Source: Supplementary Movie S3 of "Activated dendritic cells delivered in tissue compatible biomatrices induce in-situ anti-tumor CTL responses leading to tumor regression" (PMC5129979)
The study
The authors entrap activated mouse bone marrow-derived dendritic cells in fibrin gels ("biomatrices"), implant them in tumour-bearing C57BL/6 mice as a cell vaccine, and test the immune response and tumour growth.

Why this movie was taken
It is part of the live imaging of cells inside the gel. In the described co-culture, activated dendritic cells and splenocytes from tumour-bearing mice are mixed in fibrin (1 dendritic cell to 5 lymphocytes), and the gel is held in agarose under medium. Lymphocytes carry CFSE (green, a dye that fills the cell); dendritic cells carry Q Dots (red). Single panel, 20× objective, DeltaVision microscope. The methods give one image every 5 min for 24 h, but the part of the recording shown in this 30-frame clip is not stated. No clock or scale bar is visible in the frames supplied.

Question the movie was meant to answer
How do the lymphocytes inside the gel behave over time, near a dendritic cell and away from it?

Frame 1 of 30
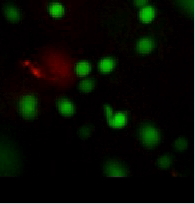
Fibrin holds two immune cell types together here in three dimensions: activated dendritic cells and splenic lymphocytes from a tumour-bearing mouse. Activated dendritic cells normally display antigen on MHC with costimulatory ligands and secrete cytokines and chemokines. T cells search for them by amoeboid crawling, driven by actin protrusion in front and myosin contraction behind, and in lymph nodes they slow or stop on recognising antigen. The movie probes whether lymphocytes can move and make contacts in this artificial matrix. CFSE fills every lymphocyte without separating T from B cells, and it does not report activation.

This opening image is an exact copy of frame 10, so it introduces the cells but is not their starting state. Most lymphocytes are compact and rounded, as resting or unpolarised cells are. They are spread through the gel's depth, so the blurred ones lie out of focus. One lymphocyte away from the dendritic cell is polarised: its bright body continues into a thin, bent, CFSE-filled extension. This is either a leading protrusion or a trailing uropod, and only movement will tell which. The dendritic cell shows a diffuse Q Dot signal and a brighter elongated streak, probably dots packed in a process. A few round lymphocytes sit beside it, one almost touching, but closeness in projection does not establish a synapse.

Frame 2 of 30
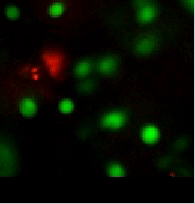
The lymphocytes are mostly at rest in the fibrin as the real time sequence begins here. Because frame 1 repeats a later image, its differences from this frame are not changes over one interval, and no retraction of the extension or movement of the dendritic cell can be read from them.

The lymphocyte away from the dendritic cell is a broad, slightly blurred oval, about one and a half times as long as wide, with no extension visible. Either it has not formed one yet, or a process lies above or below the focal plane. Most other lymphocytes are round, and one lying beyond this cell, farther from the dendritic cell, is among the most brightly CFSE-filled in the field. The dendritic cell's Q Dots form a compact wedge-shaped mass with separate puncta beside it, so the labelled material sits in at least two places, perhaps the cell body and vesicles in a process. While this mass is fairly sharp, the two lymphocytes on its near side and the one below them are blurred, suggesting that they lie at a different depth. That argues against contact at this point.

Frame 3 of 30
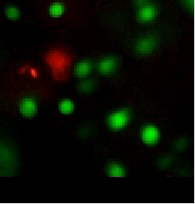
The lymphocyte away from the dendritic cell is reshaping itself, or at least shifting its body within the fibrin. Its rear edge, on the side nearer the dendritic cell, draws in slightly more than the opposite edge advances, so the cell shortens, and a blunt bulge forms on its flank, roughly at right angles to the direction of the dendritic cell. This fits actomyosin contraction pushing cytoplasm into a new protrusion. The net step is only about a third of a cell width, so sustained migration is not yet shown.

The dendritic cell is also active: its main Q Dot mass moves away from the separate puncta and toward the nearest lymphocyte, narrowing the gap in projection. The lymphocytes keep their positions and change only slightly in sharpness, so stage drift cannot explain this. The mass broadens while its Q Dot signal in total does not fall, so the labelled cell body is probably spreading or shifting in depth rather than losing label. The nearby lymphocyte stays rounded and does not polarise toward it, so contact remains unproven.

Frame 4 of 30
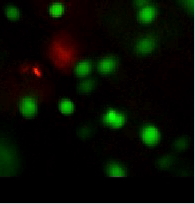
The motile lymphocyte reverses instead of migrating onward: the blunt bulge on its flank is gone, and the body shifts about a quarter of a cell width back toward the dendritic cell's side. It now has two lobes, with CFSE brightest in the one nearer the dendritic cell. Probably cortical contraction emptied one protrusion while cytoplasm flowed into another, though a fold or a rotation in depth could look the same. Repeated switching of protrusions without net travel suggests local probing of the fibrin, so the bulge in frame 3 did not become a stable front.

The dendritic cell's broad Q Dot mass moves again, losing its lower part and dimming, consistent with continued shape change or movement out of focus. Its course now runs obliquely past the nearest lymphocyte: their centres come no closer, which weakens the earlier reading of a directed approach. That lymphocyte stays rounded and in place, as do the others. The bright puncta also shift slightly the same way, but whether they belong to this cell is unclear.

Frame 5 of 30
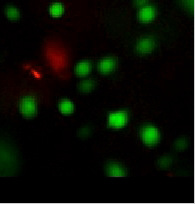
The motile lymphocyte reverses again. It pulls its two lobes into one compact, blocky body and shifts about a fifth of a cell width away from the dendritic cell, vacating the side that held its brightest lobe in frame 4. Actomyosin contraction probably emptied that lobe into the rest of the cell. Merging within one interval argues against a fixed division into two cells, and repeated back-and-forth steps still fit local probing better than directed migration.

The dendritic cell's broad Q Dot mass also turns back. It narrows, moves toward the puncta and opens the gap to the nearest lymphocyte, so the earlier approach led to no lasting contact in projection. A faint extension remains on its lower side, which could be a trailing process or out-of-focus cytoplasm. The puncta now resolve into a short chain, perhaps vesicles in a process, though no link to the mass is visible. The neighbouring lymphocytes stay rounded and in place, giving no sign of a response to the dendritic cell's movement.

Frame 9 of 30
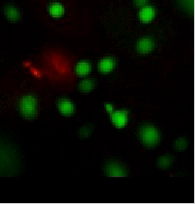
The motile lymphocyte first surges toward the dendritic cell's side, then pulls its body back and leaves a thin process behind. Its body shifts by almost half a cell width, with a blunt lobe on top. One frame later the body is rounded again, and a narrow, knob-ended extension occupies the lobe's place. The tip then barely moves through frame 9 while the body edges slightly farther away, so this process is probably a retracting protrusion or uropod-like tail held in the fibrin, rather than a front the cell follows. Its persistence over several frames contrasts with the earlier quick switching, yet net travel remains small.

The dendritic cell's Q Dot mass comes back toward the nearest lymphocyte, briefly brightening, then spreading and dimming, so frame 5's withdrawal was temporary. Its faint margin now reaches that lymphocyte in projection, but blur could bridge a gap in depth. The lymphocyte stays round and in place, with no sign of polarising in response.

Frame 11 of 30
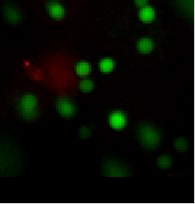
The motile lymphocyte ends its probing cycle by taking its process back. The process first lengthens and bends, its base shifting around the body's flank while the tip stays almost still, so retraction was not steady. One frame later it is gone and the cell is a smooth, bright, round body, displaced only about a tenth of a cell width toward the former base. Probably the tip lost its hold on the fibrin and cortical tension drew the cytoplasm in. The cell did not advance to the tip, which supports a retracted process over a migrating front. The focal plane also shifts, however, so a remnant could lie out of view.

That shift, which sharpens some lymphocytes and blurs others, probably explains much of the dendritic cell's dimming and broadening. A faint Q Dot thread briefly runs from the puncta toward the main mass, strengthening the case that they share a process. Q Dot haze now overlaps the nearest lymphocyte's edge, but that cell stays round and still, so a synapse remains unproven.

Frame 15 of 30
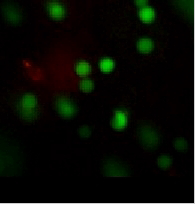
The motile lymphocyte resumes probing, so the smooth, round body in frame 11 was a pause, not the end of its cycle. It first stretches sideways, with a dim taper toward the dendritic cell's side, then draws that in and becomes compact. Next it forms two stacked lobes with a faint protrusion on another flank, and finally a kidney-shaped body with CFSE concentrated along the side farther from the dendritic cell. Actin protrusions are probably forming and collapsing in turn under cortical contraction, without one front becoming dominant. Net displacement is only about a fifth of a cell width, and the changing directions give no evidence of attraction to the dendritic cell.

Beyond it, a lymphocyte that was among the brightest at frame 2 has steadily lost about four-fifths of its CFSE signal, with no gain in the surrounding halo. In-focus neighbours hold theirs, so bleaching does not explain it; slow leakage from a damaged cell, or gradual exit in depth, could.

The dendritic cell's broad Q Dot mass dims at its centre through frame 13 and then steadies, while its signal over a wider area hardly changes. This fits spreading or movement in depth better than loss of label. The lymphocytes at its edge stay round and stationary, so proximity alone has not triggered visible polarisation.

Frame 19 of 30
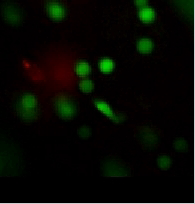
The motile lymphocyte now breaks out of local probing and takes its first clear migratory step. Through frame 18 it still shuffles in place, splitting into two lobes, merging into a compact round body, then becoming slightly blocky. A faint CFSE streak also appears in frame 16 more than one cell width from it and then almost vanishes, perhaps a passing fragment or the tip of a thin process. Within the next interval the cell stretches into a spindle, and its bright body moves about one cell width toward the dendritic cell's side, leaving a dim tail that ends in a rounded patch where it had been. This orientation fits amoeboid crawling, with a tapered front and a trailing uropod. Probably one actin-rich front has become dominant while myosin squeezes the cell forward through the fibrin. A single step toward the dendritic cell does not establish chemotaxis, since earlier steps went both ways.

By frame 18 this cell had lost between two-fifths and half of its frame-2 CFSE signal, gradually and before separating into parts, while a sharp neighbour kept nearly all of its own. Shed cytoplasm, dye leakage, local bleaching or a shift in depth could contribute.

The dendritic cell's diffuse Q Dot mass brightens and concentrates again while the nearby lymphocytes keep their sharpness. This weakens permanent signal loss as a cause of its earlier dimming and favours movement in depth or a change in spread. The adjacent lymphocytes stay round and stationary.

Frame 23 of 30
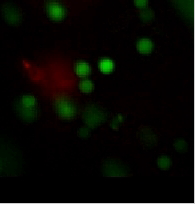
The motile lymphocyte separates into two CFSE-filled bodies, then keeps crawling on a new course. In frame 20 a rounded body with about two-thirds of the signal lies one cell width to the side of the spindle, next to a dim lymphocyte, while a smaller body with one-third lies near the starting site. The larger one stretches into a wedge, then blurs into a broad haze while other lymphocytes stay sharp, so it is probably moving in depth. The turn weakens the idea of directed approach to the dendritic cell.

The smaller body thins and in frame 23 abruptly fades into two specks. It may be a uropod held by adhesion to fibrin, torn off or still joined by a thread too faint to see, or a second, dying cell. Division is another possibility, but CFSE analyses normally assume dye is halved between daughters [PMC3759284], and this unequal, fading partner after a polarised step is not clear cytokinesis.

Far from the dendritic cell, a bright round lymphocyte loses about four-fifths of its CFSE signal in frame 23, with no widening halo. A dim, cell-sized ghost stays in place, so membrane rupture fits better than exit in depth, though no death marker proves it. The dendritic cell's Q Dot mass spreads, then concentrates nearer the lymphocytes below it, which show no response.

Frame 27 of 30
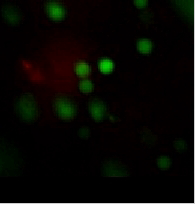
The motile lymphocyte comes back from depth still alive and probing, rather than dispersing as its haze might have suggested. It sharpens into a slanted oval, sends out several small lobes at once, bends into an arch nearer the dendritic cell, then gathers into a slightly blurred oval. Its net shift since frame 23 is about half a cell width, almost none of it toward the dendritic cell. Competing actin protrusions, or fibrin strands it squeezes around, could shape it this way. The small CFSE speck stays near the abandoned site, looking almost joined to the cell at times, so a stretched uropod remnant remains plausible.

Beside the dendritic cell, a small round lymphocyte overlying a dimmer cell vanishes between frames 25 and 26 while its neighbours stay sharp, and its lost signal does not reappear as a halo. Membrane rupture and leakage would fit, as for the distant lymphocyte in frame 23, but movement in depth is not excluded for this small cell. Other dim lymphocytes farther away fade gradually in place, which could be slow leakage or bleaching.

The dendritic cell's Q Dot mass concentrates, then spreads and dims without losing signal overall, overlapping the upper neighbouring lymphocyte. That lymphocyte stays round and still, so overlap in depth is likelier than a proven contact.

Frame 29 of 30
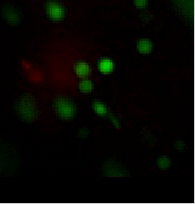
The motile lymphocyte doubles back and then strikes out again, ending with clear front-rear polarity. Its body first moves almost one cell width away from the dendritic cell's side, to lie against the CFSE speck, with a dim lobe spread around it. In the next interval it returns about the same distance and sharpens into a compact oval, trailing a thin CFSE-filled tail that runs to the speck's position. The bright body leading and the tail behind fit amoeboid crawling, with myosin squeezing the rear and a uropod probably held by fibrin.

The speck also shifts with the tail's tip, which favours a still-attached, stretched uropod over a torn-off piece, a daughter or a dying cell, though overlap in depth remains possible. Such a tether could explain why this lymphocyte keeps returning to one site. In collagen gels too, T cells alternate directional movement with localised scanning [PMC2276041], so repeated return need not require one.

The dendritic cell's puncta stay in place while its diffuse Q Dot mass remains dim. The round lymphocytes beside it neither move nor polarise.

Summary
Fibrin holds CFSE-filled lymphocytes and a Q Dot-labelled dendritic cell in three dimensions, where a lymphocyte must deform and pull on fibres to move. No clock is shown. Frame 1 is a copy of frame 10 and frame 30 repeats frame 29, so the sequence runs from frame 2 to frame 29: about 2 h 15 min if images are 5 min apart. One lymphocyte away from the dendritic cell forms and withdraws lobes and a thin process with little net travel through frame 18, about 80 min on that assumption. It becomes spindle-shaped and steps about one cell width toward the dendritic cell's side (frame 19, about 85 min), appears as two unequal bodies (frame 20), turns, blurs, returns, and ends with a bright body and thin tail (frame 29). Alternating actin protrusion and myosin contraction probably drive this. The dendritic cell's diffuse signal shifts, spreads and concentrates again, partly through refocusing, while its puncta stay nearly in place but dim. Most lymphocytes remain round and stationary; some lose CFSE, gradually or within one frame.

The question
The movie answers this partly. Lymphocytes can remodel and crawl in the gel: the cell away from the dendritic cell probes in frames 2–18 and steps in frames 19 and 29. Lymphocytes beside the dendritic cell stay round and in place (compare frames 2, 11, 19 and 29), except one that vanishes, but most distant ones are still too, so proximity makes no visible difference. They could be arrested on contact, resting, trapped or non-viable. In two other movies of the paper, by contrast, a lymphocyte moves around a dendritic cell while staying close. The supplement's captions describe lymphocyte movement in one movie and division in another, and which belongs here is uncertain. Frame 20 is the only candidate division: its bodies share CFSE about two to one, and the smaller fades and later meets the cell's tail, which favours a uropod. The reversals do not establish chemotaxis, and one dendritic cell and one mover cannot support a general rule.

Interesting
1. The motile lymphocyte's tail ends near its old site in frame 29, and the cell repeatedly returns there. A fibrin-anchored uropod may tether it. Confidence is moderate; a separate fragment or an unequal daughter could overlap. Nuclear, membrane and fibrin labelling in fast z-stacks, with integrin or myosin II inhibition, would test this.

2. A lymphocyte far from the dendritic cell loses about four-fifths of its CFSE signal in frame 23 and leaves a fixed, fading ghost; another beside the dendritic cell vanishes between frames 25 and 26, and a third fades almost completely from frame 2 onward while a sharp neighbour keeps its signal. Loss of cellular CFSE is used elsewhere as a sign of killing [PMC3442097]. Another movie of the paper shows the same one-frame loss, so death or membrane rupture in the gel may recur. Confidence is moderate for the first cell and low for the others, which may leave focus. A membrane-impermeant death dye, caspase reporter and z-stacks, with and without dendritic cells, would distinguish killing from culture stress.

3. Q Dot signal overlies the lymphocyte beside the dendritic cell in frames 11 and 29. Transfer of membrane or vesicles is possible, but the overlap rises when the Q Dot mass spreads (frames 17 and 27) and falls when it concentrates (frame 20), which favours blur from another depth. Confidence in transfer is low. Confocal sections, then flow cytometry of recovered lymphocytes with a free-Q Dot control, would test it.

